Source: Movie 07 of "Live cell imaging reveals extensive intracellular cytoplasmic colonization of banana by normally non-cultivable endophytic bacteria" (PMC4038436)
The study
The authors use live microscopy of fresh banana tissue sections, callus, cell suspensions and protoplasts, with and without stains, to ask what the very small particles seen in the cells are, and whether they include endophytic bacteria (bacteria living inside plants).

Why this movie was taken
To view a single cell separated from its neighbours, with a clear boundary. The cell is from an embryonic cell culture of banana cv. Grand Naine (AAA genome), loosened with cellulase and pectinase (2–4 h), rinsed repeatedly and filmed with a ×100 objective (×1000), apparently in bright-field. Single panel; the printed clock runs from 00:00:00 to 00:00:19, apparently in seconds; no scale bar. There is no fluorescent marker. The frames show pink-red colour; some preparations were mounted in 0.005 % safranin, a red dye that stains bacteria, but the caption for this movie does not mention it. Unsure: the colour would also fit Movie 08 (enzyme-treated cells in dilute safranin).

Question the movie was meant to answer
What small particles can be seen, where are they relative to the cell boundary, and what, if anything, do they do over time?

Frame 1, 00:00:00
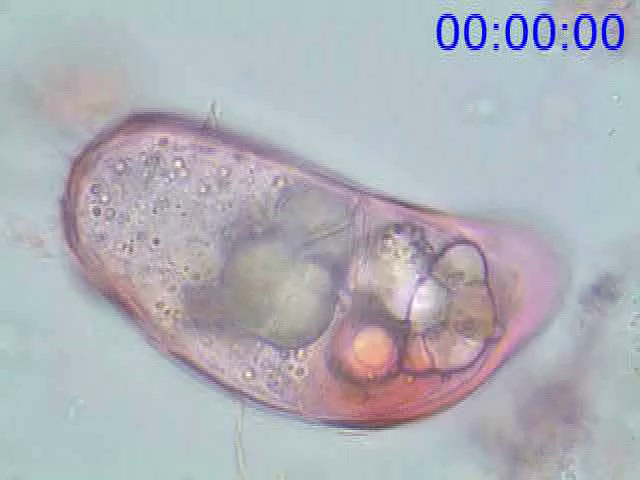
This is a single banana cell, freed from its embryogenic culture by enzymes that dissolve the pectin between cells and part of the wall. Normally the wall resists turgor while the plasma membrane just inside it encloses the cytoplasm, nucleus, plastids, mitochondria, lipid droplets and vacuoles. In a living cell, actin and myosin carry organelles along cytoplasmic strands. The experiment asks whether the smallest particles are such organelles or bacteria living inside the cell, and how they behave.

The cell still has a continuous boundary, so the digestion has separated it without removing its outline. Its contents are strongly polarised. One half holds many small, round, refractile particles, some with dark rims and bright centres, scattered inside the boundary and only about one forty-fifth of the cell's length across; they could be lipid droplets, small plastids, vesicles or bacteria. Two pale bodies, a large one and a smaller one, lie near the middle, against a strand or fold crossing the cell. The other end contains large vacuole-like compartments with sharp borders and a dense sphere, possibly the nucleus or a storage body. Colour is concentrated around these, probably safranin if it was added, which could mean dense or damaged cytoplasm. One still cannot show viability, or distinguish streaming, Brownian jiggling and swimming.

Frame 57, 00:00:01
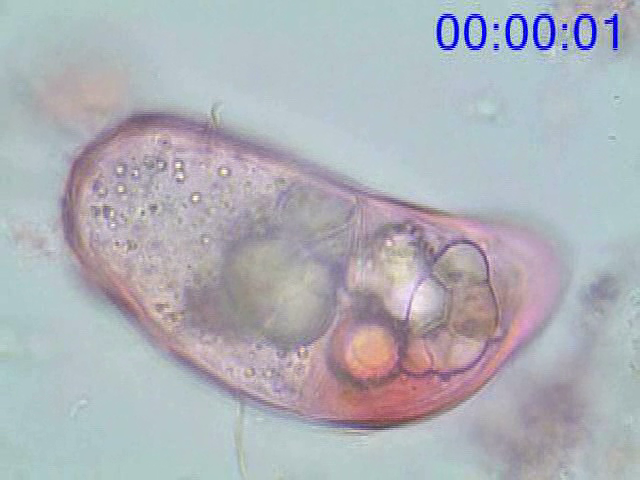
The small particles in the particle-rich half are jiggling, while the cell boundary and the large internal bodies hold their places. Recognisable particles typically end less than half a diameter from where they began nearly two seconds earlier, in no common direction, and none makes a long run. That fits undirected thermal motion in a fluid, either thin cytoplasm or vacuolar sap. Nothing here shows a shared direction, as actin–myosin streaming would give, or the sustained paths of swimming bacteria. Because focus also shifts slightly, particles that brighten or vanish may be leaving or entering the focal plane rather than forming or dissolving.

At the other end, the clustered compartments now show straighter, angular shared borders. They are probably vacuole-like bodies pressed together like bubbles in foam, seen at a different depth, not newly formed partitions. The movement alone cannot establish whether the particles, or the cell, are alive.

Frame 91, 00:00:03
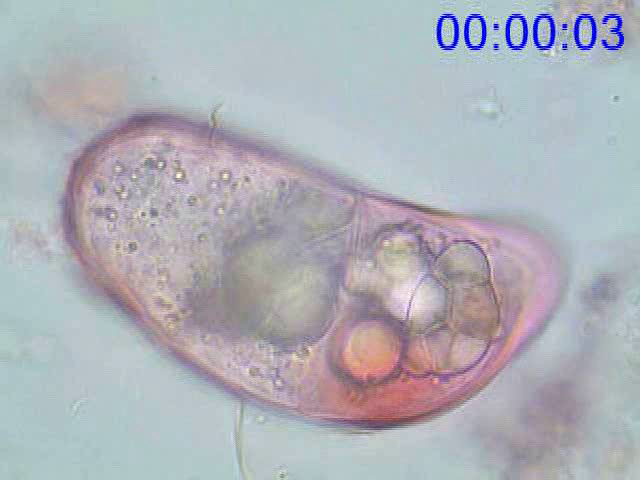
The small particles keep jiggling without getting anywhere, which suggests that they sit in a fluid thicker than water. A close pair near the rounded end keeps its place and spacing, and other recognisable particles end typically about a third of a diameter from where they began, in no common direction. If they are about a micrometre across (there is no scale bar), free Brownian motion in water would typically carry them one or two diameters in this time; if they are nearer two micrometres, the difference from water is much smaller. Cytoplasm therefore fits better than dilute sap, but not conclusively. Extra particles now visible among them probably came into focus, since the large pale body blurs and the dense sphere's bright centre broadens at the same time.

The vacuole-like compartments keep their junctions, with no fusion or splitting, and the crossing strand stays put. No streaming is visible, which would fit injured cytoplasm but does not prove it, and no particle swims.

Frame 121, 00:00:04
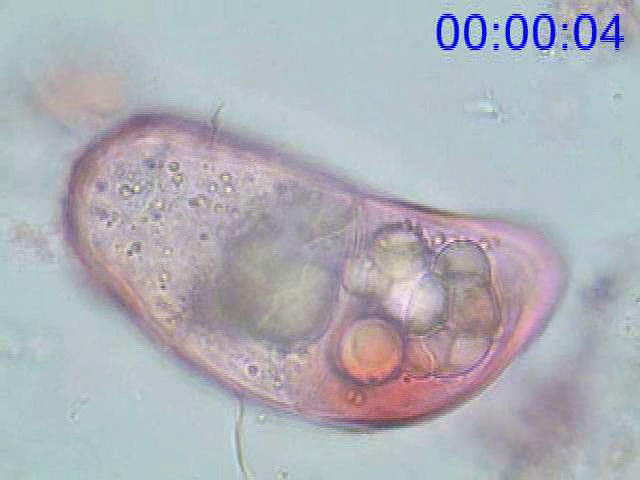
The two ends of the cell appear to hold their small particles differently. In the particle-rich half, particles wander typically by about a third of a diameter within this second, each step unrelated in direction to the one before, and one close dark pair tilts while staying together. That is undirected jiggling, probably thermal. The tilting pair could be two attached bodies or two that are simply close, so it is not evidence of a dividing bacterium.

At the stained end, the beads along the vacuole-like cluster move no more than the debris outside the cell, and a small ringed pair beneath the dense sphere sharpens without travelling. It most likely came into focus, since the compartment borders and the sphere's edge change gradually with it. These particles are probably pinned in stiffer, perhaps coagulated, cytoplasm or stuck to membranes. The compartments keep their arrangement, and I still see no streaming or swimming.

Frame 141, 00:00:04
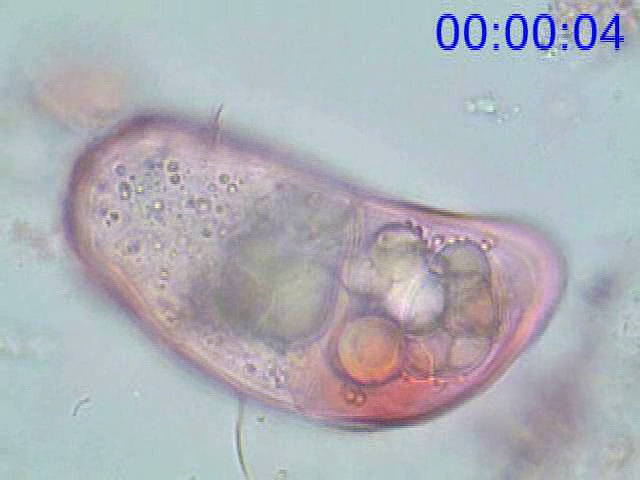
The stained end still holds its small particles in place while those in the other half keep jiggling, so the difference between the two ends persists over this fraction of a second. A row of beads along the outer edge of the compartment cluster becomes clearer but keeps its order and spacing. The ringed pair beneath the dense sphere also keeps its position and orientation. The beads are probably lipid droplets or vesicles caught in the thin cytoplasm against the compartment membranes, though bacteria stuck there could look the same. Compartment borders soften as the beads sharpen, so focus, not accumulation, explains their appearance.

In the particle-rich half, most particles shift by less than a third of a diameter, with no shared direction or long run. Some close pairs hold their spacing and others loosen, which is the spread expected of thermal motion alone and needs no extra tethering. The compartments neither fuse nor split. Their lens-like bright interiors leave swollen starch-containing plastids possible, so "vacuole-like" should remain provisional.

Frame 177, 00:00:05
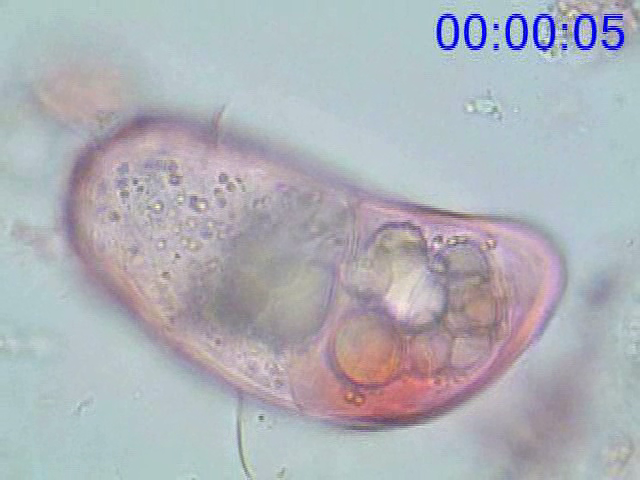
The small particles remain mobile in one half of the cell and held at the stained end. In the mobile half, particles typically shift by about a quarter of a diameter over this second. A dark particle stays close beside a bright-centred one nearer the pale body; the two were already neighbours and they tilt slightly without separating, so this shows neither division nor a new attachment. There is no common drift or swimming run, so thermal jiggling still fits best. Several particles near the rounded end that had bright centres now look dark in the same places, as a refractile body does when focus passes through it.

At the stained end, the bead row and the ringed pair keep their order even as their centres brighten. The compartments also keep their junctions while their lower shared walls sharpen and the dense sphere's rim broadens, which points to a new focal depth rather than swelling. Fine lines crossing the brightest compartment could be membrane folds or layering in a starch grain, so its identity stays open.

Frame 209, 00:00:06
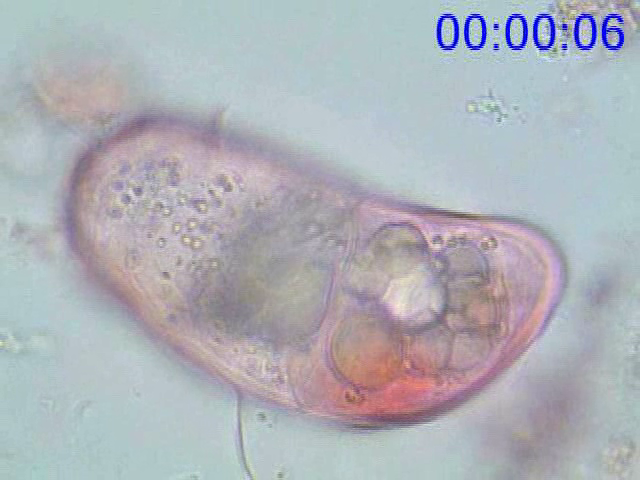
The small particles keep jiggling in the particle-rich half while those at the stained end stay put, so the two ends still behave as separate environments. In the mobile half, particles shift typically by about a third of a diameter with no common direction, no swimming run and no streaming. Those nearer the rounded end now look mostly dark and are blurring, while many nearer the pale body have bright centres. A refractile droplet, starch granule or bacterium can look either way above or below focus, so this probably reflects depth rather than two kinds of particle.

At the stained end, the bead row keeps its order and the compartments keep their junctions. Rims there darken or blur with focus, without fusion or swelling.

The crossing strand appears as parallel lines running almost from one side to the other, close to where staining and mobility change. My earlier "strand or fold" may be too narrow: it could be a protoplast or vacuole boundary, or even a cross wall between two cells.

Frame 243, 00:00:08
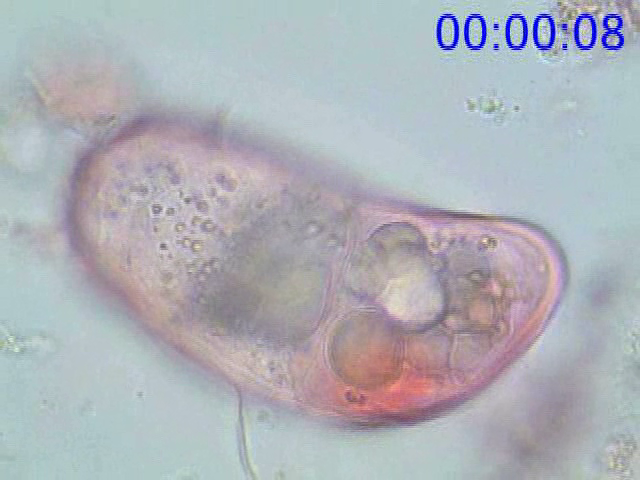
The small particles appear to form a curved layer beneath the cell surface. As focus moves, the sharp ones have withdrawn from the boundary and now lie only in a compact area beside the pale body, while those toward the rounded end fade. A slice passing toward the top or bottom of a dome would do this. The layer is probably cortical cytoplasm around a particle-poor interior, although the space between membrane and wall, where bacteria have been reported in banana shoot tissue (PMC4455319), is too close to separate. Particles that had bright centres show darker rims in much the same places, so depth alters their look without identifying them. They shift by about a third of a diameter, and I see no directed run or streaming.

At the stained end, a small lens-shaped body gradually sharpens among the compartments without travelling in, so it was probably already there. The brightest compartment loses its fine lines and its lower edge looks rounder, which suggests that the lines lie at another depth. The dense sphere shows a crisp double outline, possibly an enclosing membrane or an optical fringe. Its fairly even interior shows no clear nucleolus, so a nucleus is possible but unproven.

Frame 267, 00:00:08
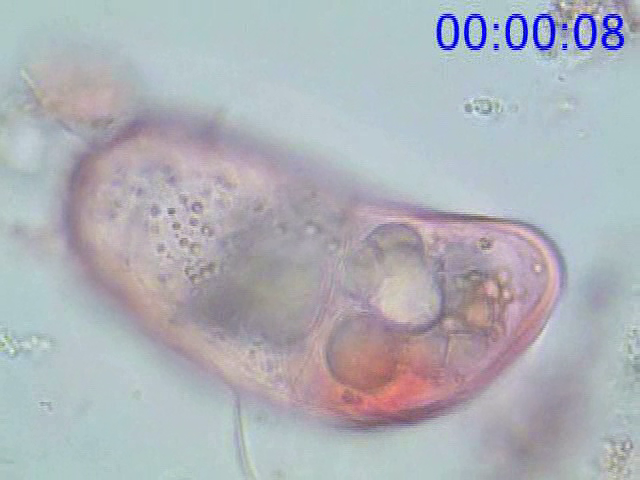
The stained end is still holding its particles in place, and a deeper or shallower layer of its cytoplasm is now in view. Beside the compartment cluster, small rounded bodies gradually sharpen where faint ones already lay, as does a single bright bead just inside the boundary at the tip. None travels in, while the bead row and the ringed pair beneath the sphere fade, so this is a change of depth rather than particles forming or gathering. The newly clear bodies look tinted. They may have taken up dye, but stained cytoplasm above or below could tint droplets, vesicles or bacteria alike.

The dense sphere's double outline gives way to a single dark rim without a clear change in size, so I now favour an optical fringe over an enclosing membrane.

In the other half, sharp particles remain only in a compact patch close to the pale body, where the curved layer probably reaches its top or bottom. They shift by about a third of a diameter, while a tight group there largely stays together. With no common drift or swimming run, slow thermal motion still fits best.

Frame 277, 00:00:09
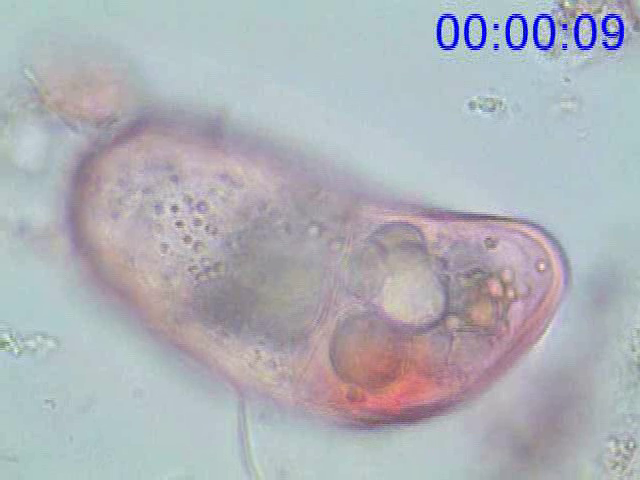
The cell's small particles hardly rearrange over this fraction of a second, as slow diffusion would predict. About a dozen recognisable particles in the particle-rich half keep nearly the same pattern, including the tight group near the pale body, and each shifts by about a fifth of a diameter. Part of that movement is shared by the boundary, the dense sphere and debris outside the cell, so the whole field moved, not the cytoplasm. If the particles are about a micrometre across, free Brownian motion in water would typically displace each by a good part of a diameter, so a viscous cytoplasm is more likely. The boundary is blurred here and no sharp particle lies near it, which again suggests a focal plane near the cell's top or bottom surface.

At the stained end, the tinted bodies keep their order. The tip bead gains a dark rim and a small bead clears beside the brightest compartment, both without travelling, so depth is again the likeliest cause. I see no streaming or swimming, but non-motile bacteria would also stay put, so stillness does not identify the particles.

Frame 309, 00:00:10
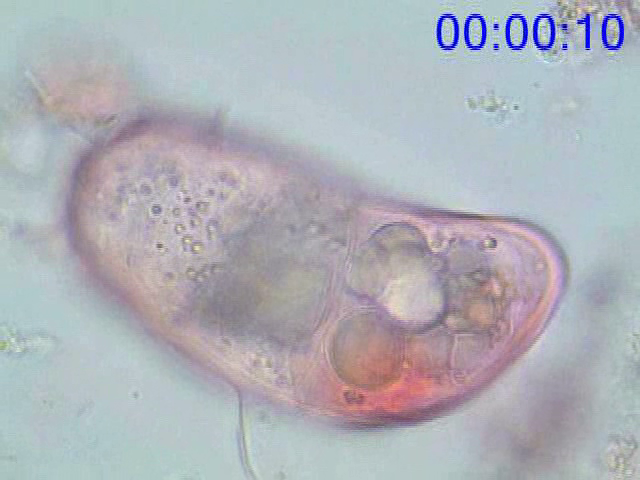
The cell is keeping its structures fixed while its small particles slowly drift apart from their earlier pattern. Focus has turned back toward the depth of two seconds ago, and at that shared depth the stained end looks almost unchanged, whereas the particle-rich half has partly rearranged. Over the last second its particles shift by about a quarter of a diameter, so the change builds up from small undirected steps, as diffusion in a viscous fluid does, rather than from streaming. Many particles switch from dark to bright centres, and extra ones gradually come into view as the sharp zone widens again.

At the stained end, the ringed pair beneath the dense sphere is clear again in its old place, so its earlier fading was loss of focus, not departure. The tip bead and tinted bodies now fade where they lie. The sphere's double outline also returns without a change in size, consistent with an optical fringe, though a membrane is not excluded.

Thin, angular borders sharpen below the tinted bodies, probably cytoplasmic sheets between small vacuoles. I see no particle travelling along them, so streaming remains undetected.

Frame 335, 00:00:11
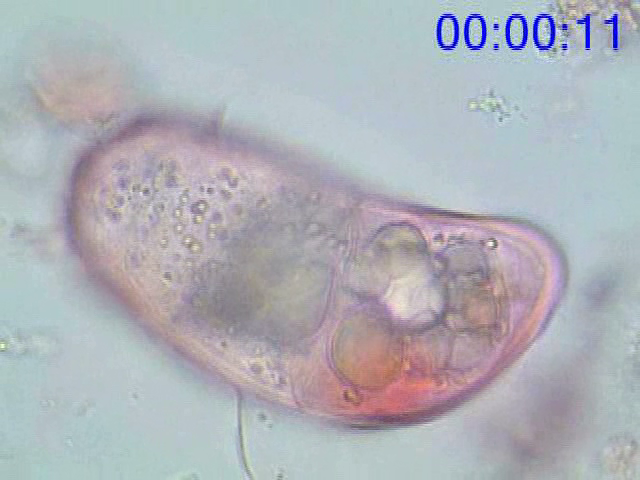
The cell is still letting its particles shift only by about a quarter of a diameter in a second, and the focal change reveals more of how its interior is divided. In the particle-rich half, the close pairs beside the pale body keep their spacing, while more dark particles gradually appear toward the rounded end. They probably lie at another depth in the same curved, viscous layer, since none is seen travelling there.

At the stained end, the bead near the upper edge becomes bright-centred and the ringed pair beneath the sphere becomes clearer, both without leaving their places. Fine, angular lines return across the brightest compartment, so they belong to a fixed layer and are probably folded membranes or overlapping compartment edges.

The pale body's edge facing the stained end sharpens into a smooth curve, separate from the crossing strand. That suggests a bounded body, perhaps a vacuole, lying against the partition; whether the partition is a cross wall remains open. Streaming and swimming are still not visible.

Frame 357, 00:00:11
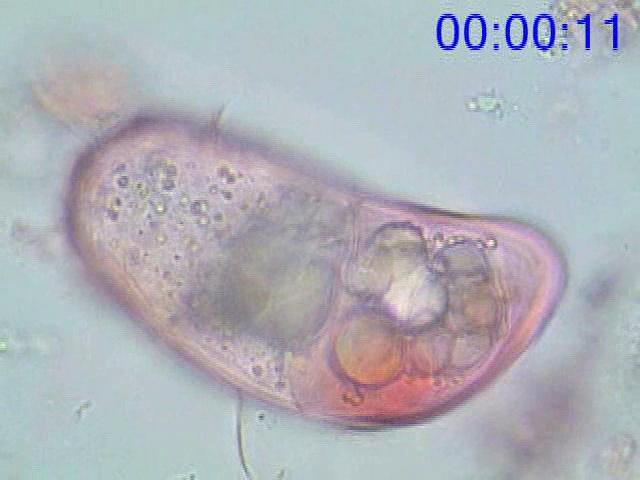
The stained end keeps its contents locked in place, and the new focal depth shows more clearly where that material stops. Along the tip-facing side of the compartment cluster, a wavy double line gradually sharpens without moving. Beyond it lies a paler zone with few particles before the outer boundary. This could be the edge of a protoplast shrunken away from its wall, as happens in plasmolysed or dying cells, or a cytoplasmic layer bordering another vacuole. No retraction is seen here.

The bead row becomes bright-centred in the same order, and the ringed pair beneath the sphere stays put. In the other half, particles near the rounded end gain dark rims while bright ones nearer the pale body dim in place, as expected for one layer seen at different depths.

The crossing partition now appears to meet the boundary on both sides, and the strong staining stops near its lower part. That makes a cross wall between two cells more plausible, though still unproven.

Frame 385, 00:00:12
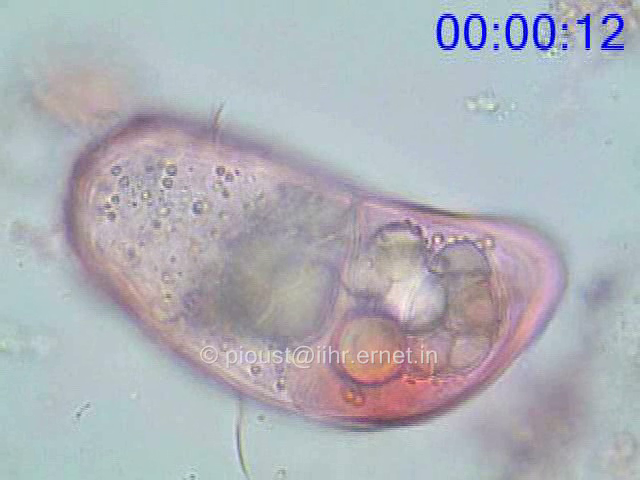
The partition between the two halves now looks more like a real cross wall, which would explain why staining and particle mobility change so abruptly there. Its paired lines sharpen in place and flare into a small wedge where they meet the outer boundary, as walls often do at a junction between plant cells. This may therefore be two sister cells still joined, one heavily stained and probably injured, although a membrane fold or protoplast edge remains possible.

In the particle-rich half, the particles gain crisp dark rims while most stay within about half a diameter of their places, and the close pairs hold together. I see no streaming or swimming. The ringed pair beneath the dense sphere also stays put, but its centres turn bright and take on the tint of the stained cytoplasm around it. Small refractile bodies can act as lenses for that colour, so the tint does not show dye uptake or identify them as bacteria.

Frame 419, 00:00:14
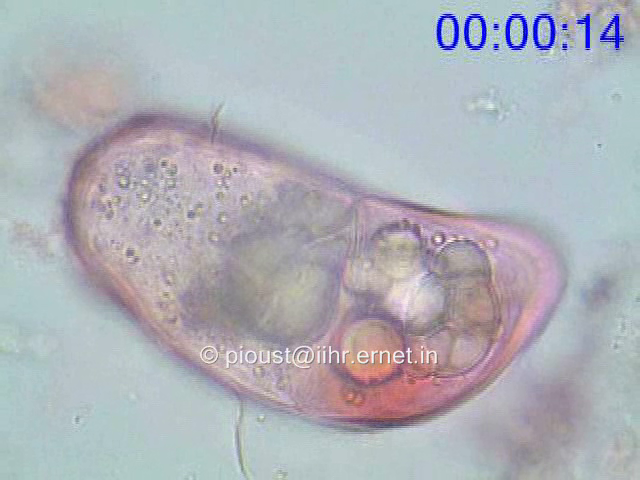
The stained end still holds its contents in place, and the changing focus suggests that its compartments sit inside a shared outline. The wavy double line on their tip-facing side gradually resolves into one dark, scalloped border that curves around several of them without moving inward. This fits a protoplast surface shrunken earlier, or a thin cytoplasmic layer pressed over swollen vacuoles, but no shrinkage occurs here.

Along that border, the bead nearest the partition gains a crisp dark ring and one toward the tip stays separate, while those between them blend into a bright fringe. My "bead row" may therefore have counted some membrane edge as particles. The ringed pair beneath the sphere dims in place.

In the particle-rich half, more bright-centred particles come into view, and most shift by about a third of a diameter with no common direction. Focus is back near the depth of ten seconds ago, when the stained end looked much the same, yet the particle pattern here has become largely different. Slow, unbiased diffusion explains that without streaming or swimming, neither of which I see, and the particles remain unidentified.

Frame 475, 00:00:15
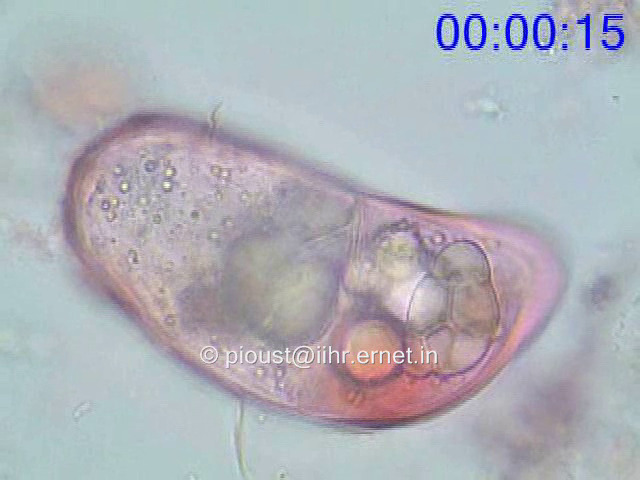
The compartments at the stained end now look more like fluid-filled vacuoles separated by thin sheets of cytoplasm. A smooth, curved border gradually sharpens across the brightest compartment and meets its neighbours at three-way junctions, as in foam, where tension rounds and joins the films. It appears along a line already faintly visible, so this is a focal change rather than a new partition. I would now read the "folded membranes" or starch layering there as mainly one compartment edge overlapping another, although compound starch grains can also have faceted borders.

The scalloped outer border thins to a smooth line as its bright fringe fades, while the ringed bead near the partition dims in place. Much of the fringe was therefore probably optical, but that bead remains a separate body.

In the particle-rich half, several particles become bright-centred near the rounded end. Recognisable groups mostly keep their neighbourhoods, with small shifts in no common direction and no visible streaming or swimming.

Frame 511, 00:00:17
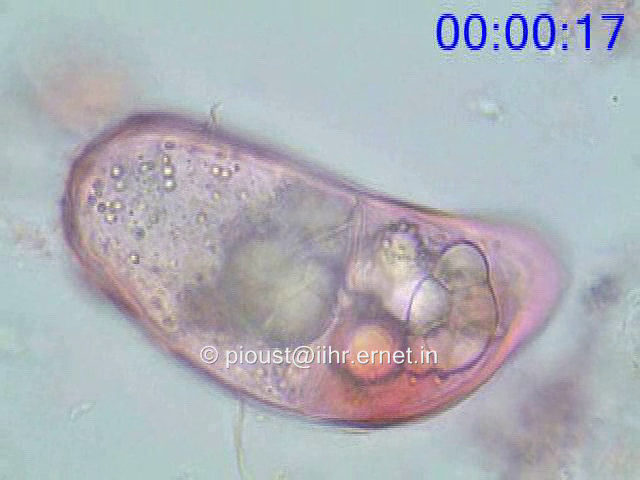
The stained end is probably showing one group of vacuoles at two depths: pressed flat against each other where they touch, and domed where they bulge free. The brightest compartment gradually takes on a nearly circular outline while its left border holds its place, and the three-way junctions below it blur. That suits a fluid-filled vacuole rounded by membrane tension, seen nearer its free surface, and not one swelling or separating.

Small beads on the upper margin of the cluster gain dark rims, and two tinted beads clear in place along its lower margin as the ringed pair beneath the sphere fades. They are probably droplets or vesicles held in thin cytoplasm, although attached bacteria remain possible.

In the particle-rich half, several particles become bright-centred and a short row stands out near the rounded end. Most of its members were already there, so this is not evidence of a dividing bacterial chain. Neighbours shift by less than about a diameter, without visible streaming or swimming.

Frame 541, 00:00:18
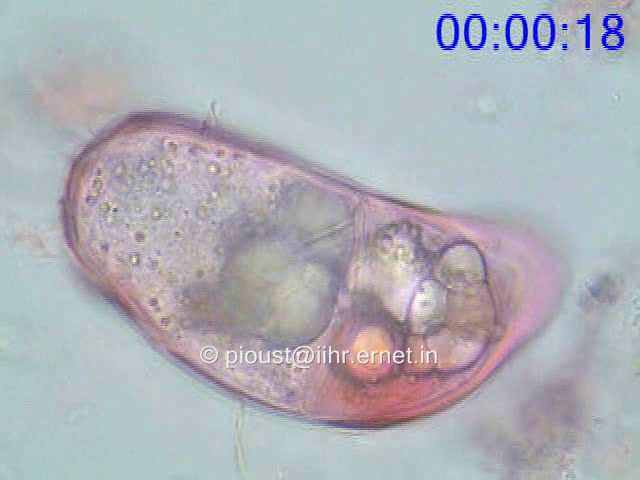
The stained end keeps its contents fixed as the focus moves to another level, which supports a domed, vacuole-like shape for the brightest compartment. Its left border holds still while the opposite side draws in, leaving a narrower oval. A rounded body does this when it is cut nearer its surface, and neighbouring borders change focus too, so real shrinkage is unlikely. A few tiny specks gradually clear over it without travelling. They probably sit in the thin cytoplasm covering it or on its membrane, although particles inside it cannot be excluded.

In the particle-rich half, bright centres fade and the sharp particles now lie farther out, with several dark-rimmed ones close inside both long sides and the rounded end. This is the wide part of the curved layer seen earlier, probably peripheral cytoplasm between wall and vacuole, where droplets, plastids or bacteria could all be found. Recognisable particles shift by about a fifth of a diameter, with no visible streaming or swimming.

An oblique strand from the partition to the pale body also sharpens in place, perhaps a cytoplasmic strand or membrane fold; nothing is seen moving along it.

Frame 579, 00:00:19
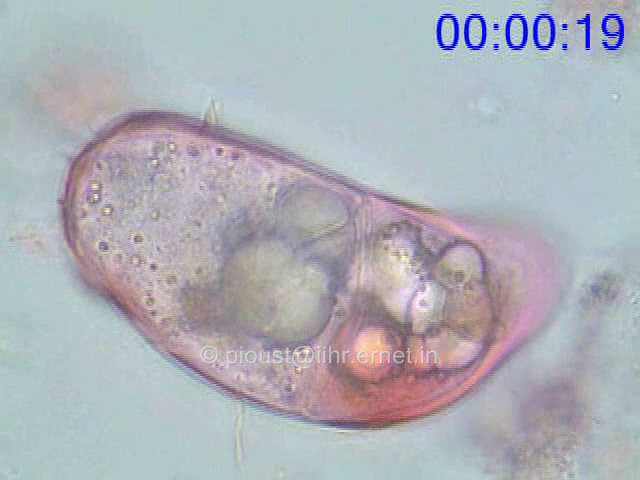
The particle-rich half now shows most clearly that its small particles lie in a peripheral layer. Many sharp ones sit just inside the boundary along both long sides and around the rounded end, while the middle is comparatively empty of them. Particles filling one large compartment should also be sharp in the middle, so cortical cytoplasm around a vacuole is the better fit, though the narrow space under the wall is not excluded.

The two pale bodies also gain crisp outlines: a smooth-edged sphere against the partition beside a larger body with rounded lobes, with darker, granular material between and around them. These are probably several vacuoles wrapped in cytoplasm, although large plastids or storage bodies could look similar. Neither moves or divides.

A bead beside the partition gains a dark rim where a faint spot already lay, and specks clear over the compartments at the stained end, again without travelling. Near the rounded end, close pairs stay together as their rims sharpen.

Across the 19 seconds I have seen slow, undirected jiggling but no convincing streaming, swimming or division. That leaves non-motile bacteria, droplets and small organelles all possible; identifying them would need a DNA-specific or lipid stain.

